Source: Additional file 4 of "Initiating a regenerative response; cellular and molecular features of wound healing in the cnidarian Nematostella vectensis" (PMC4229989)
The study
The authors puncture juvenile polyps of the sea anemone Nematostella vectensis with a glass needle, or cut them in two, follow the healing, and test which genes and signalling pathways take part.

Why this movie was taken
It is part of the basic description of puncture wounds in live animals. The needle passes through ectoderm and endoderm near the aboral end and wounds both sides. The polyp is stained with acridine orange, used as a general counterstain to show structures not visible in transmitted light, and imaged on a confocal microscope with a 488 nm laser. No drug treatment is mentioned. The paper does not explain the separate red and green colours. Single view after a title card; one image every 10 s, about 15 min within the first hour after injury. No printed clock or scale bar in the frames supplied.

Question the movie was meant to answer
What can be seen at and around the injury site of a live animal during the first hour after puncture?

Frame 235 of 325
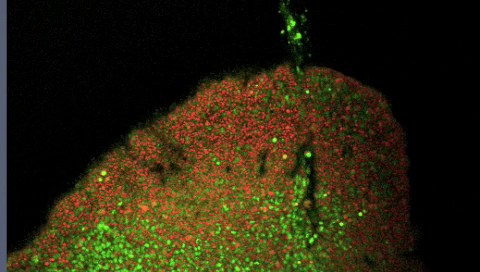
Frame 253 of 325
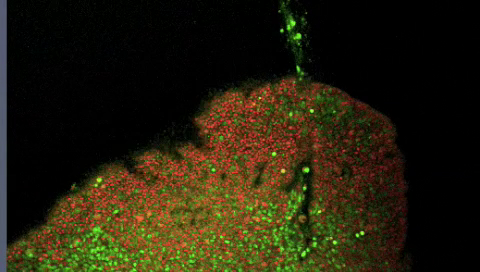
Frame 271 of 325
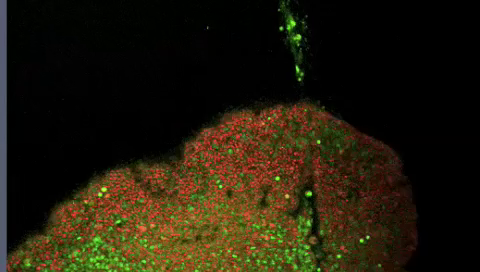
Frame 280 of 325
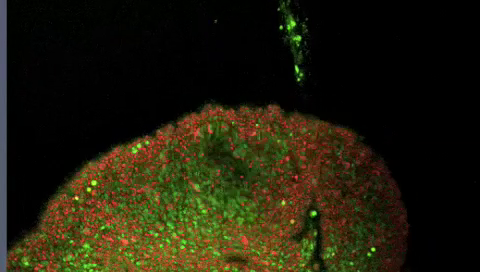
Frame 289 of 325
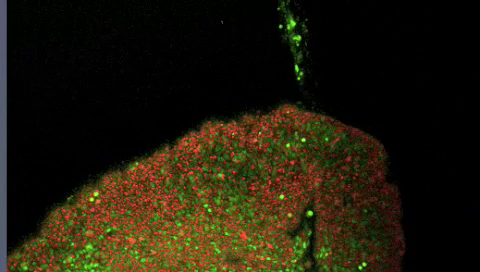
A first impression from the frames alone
A faint seam that travels with the tissue continues the slit toward the tip. Seen: after the stationary outer track has separated, a weak line still appears to run from the slit toward the tip (clearest about 245-298), and tissue on its two sides is stained somewhat differently. It stays above the slit as both retreat. The notes attribute loss of the outer track to a strand left behind and do not mention this line. Inference: it could be a closed or pressed part of the wound, an imprint left by the strand, or the line where a mesentery attaches. Established knowledge: mesenteries run lengthwise in this animal. If it is a mesentery, the tear may follow or lie beside a structural line.

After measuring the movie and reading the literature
A short groove extends the wound slit tipward
After a sticky thread pulls away from one punctured sea anemone, a short faint line stays in the skin just beyond the open slit, but it is clear only for part of the movie, fades well before the body tip, and cannot be identified as a closing wound, a pressed mark or a fold.

This is one animal in one view, with no depth and no marker of cell edges, so what the line is made of cannot be tested here.

The movie shows a punctured Nematostella retreating from a sticky, debris-filled strand that stays almost still while the tissue slides away. At first a dark track runs from the open slit to the aboral tip. The reader saw that after the strand has left, a faint line still continues the slit.

I aligned every image on the bright body at the top of the slit. Just above the slit, the line is darker than all 13 equally wide comparison strips in 21 of 36 independent images from frame 219 on: every one of 13 in frames 237-273, but only 1 of 6 just before, 2 of 10 just after, and 5 of 7 at the end. Before frame 219 it is not detected in any of 12. Halfway and beyond to the tip it passes in only 5 of 36, so it does not reach the tip. The staining difference between the sides is gradual and already there at the start.

Does it travel with the tissue? The patch around it does. The line's far end moves the same way but at about half the speed, because the line lengthens as the animal retracts. That fits neither a mark fixed in space nor a rigid mark in the tissue.

The earlier track's lower part did belong to the tissue: it stayed beside the bright body in 12 of 12 images through a sideways shift that the strand debris did not follow, and left a faint trace after separation. The new line lies beside that trace, not on it. I first thought that the bright right edge could be followed from the open track onward; a matched test supports this in only 2 of 12 early images, so I withdraw it.

The best reading is a shallow groove where the slit tapers out, with a contraction fold as the main rival. A healed seam, as seen forming in Clytia, is not supported: the line darkens and lengthens. A mesentery is unlikely, since the line is missing early and farther out, and the paper draws the puncture aboral to the mesenteries, though some fixed animals show lines close to wounds.

The paper describes the strand but not this line, and its other three movies cannot test it. It is a small, probably ordinary detail of a wound edge.

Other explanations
1. Surface fold from contraction or change of optical level, not itself wounded (about 0.25, raised). For: absent early (0/12), strong in 237-273 (13/13), almost lost in 276-303 (2/10), back in 306-324 (5/7), with a change of tissue level at 279-285; it lengthens during retraction. Against: it always meets the slit apex when seen. Deciding test, a depth stack, cannot be run.
2. True healing seam (about 0.10). For: the dark track narrows at 36-65 px between 183 and about 237; zippered seams are known in Clytia. Against: near the slit the line darkens and lengthens (-0.17 to -0.27; about 30 to 46-59 px), opposite to sealing; strand removal or a level change could explain the narrowing; the paper gives about six hours to heal.
3. Mesentery attachment (about 0.06). For: mesentery muscles run lengthwise and reach the aboral region. Against: not detected in the outer part of the path (5 of 36) nor before frame 219 (0/12), and the paper's Figure 1C draws the puncture aboral to and between the mesenteries. Figure 2A does show lines beside some wounds, so it is not excluded.
4. Noise or averaging artefact (about 0.04 for the line near the slit; likely for the part said to reach the tip). Persistent streaks come from ordinary rows of cells, and 15 of 36 later images do not beat the null near the slit.

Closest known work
Nearest: PMC5735930 (opened in passages), Clytia wounds whose lamellipodia zipper into a seam that contracts along its length and leaves no scar. Same: a line where a cnidarian wound lay. Different: cell edges resolved and closure shown there, neither here. What is left as new is only that a short line of unknown nature lies beyond the slit in one live Nematostella.
PMC4229989 (source, opened): same animal; reports the strand, not the line.
PMC4691047 (opened in passages): Nematostella amputation, closure at about 6 h; folding at the cut makes closure hard to judge by DIC or confocal, the same limit as here.
PMC4088927 (opened in passages): longitudinal muscles in eight mesenteries; basis of the mesentery rival.
PMC13329811 and PMC10620158: Clytia wound healing, search abstracts only, not opened.

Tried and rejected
Line reaching the tip: rejected (5 of 36 images at 45-75 px). Simple shadow of the stationary strand: rejected for the lower early track (12 of 12 images). Exact imprint of the track: the line lies about 12 px to its right. Right lip followed continuously from frame 183: withdrawn, since my first lip search always returned a maximum and only 2 of 12 early images beat a matched null. Rigid travel with the slit: the end moves at 0.49 of body speed. Sharp staining boundary: shading is gradual and present from the start. My first line test chose the best offset and slope near the slit only, so it favoured the line; a check uses windows of equal width. The first tracker lost the body after frame 303 and later frames were re-tracked. One plot call failed, redone in a check.

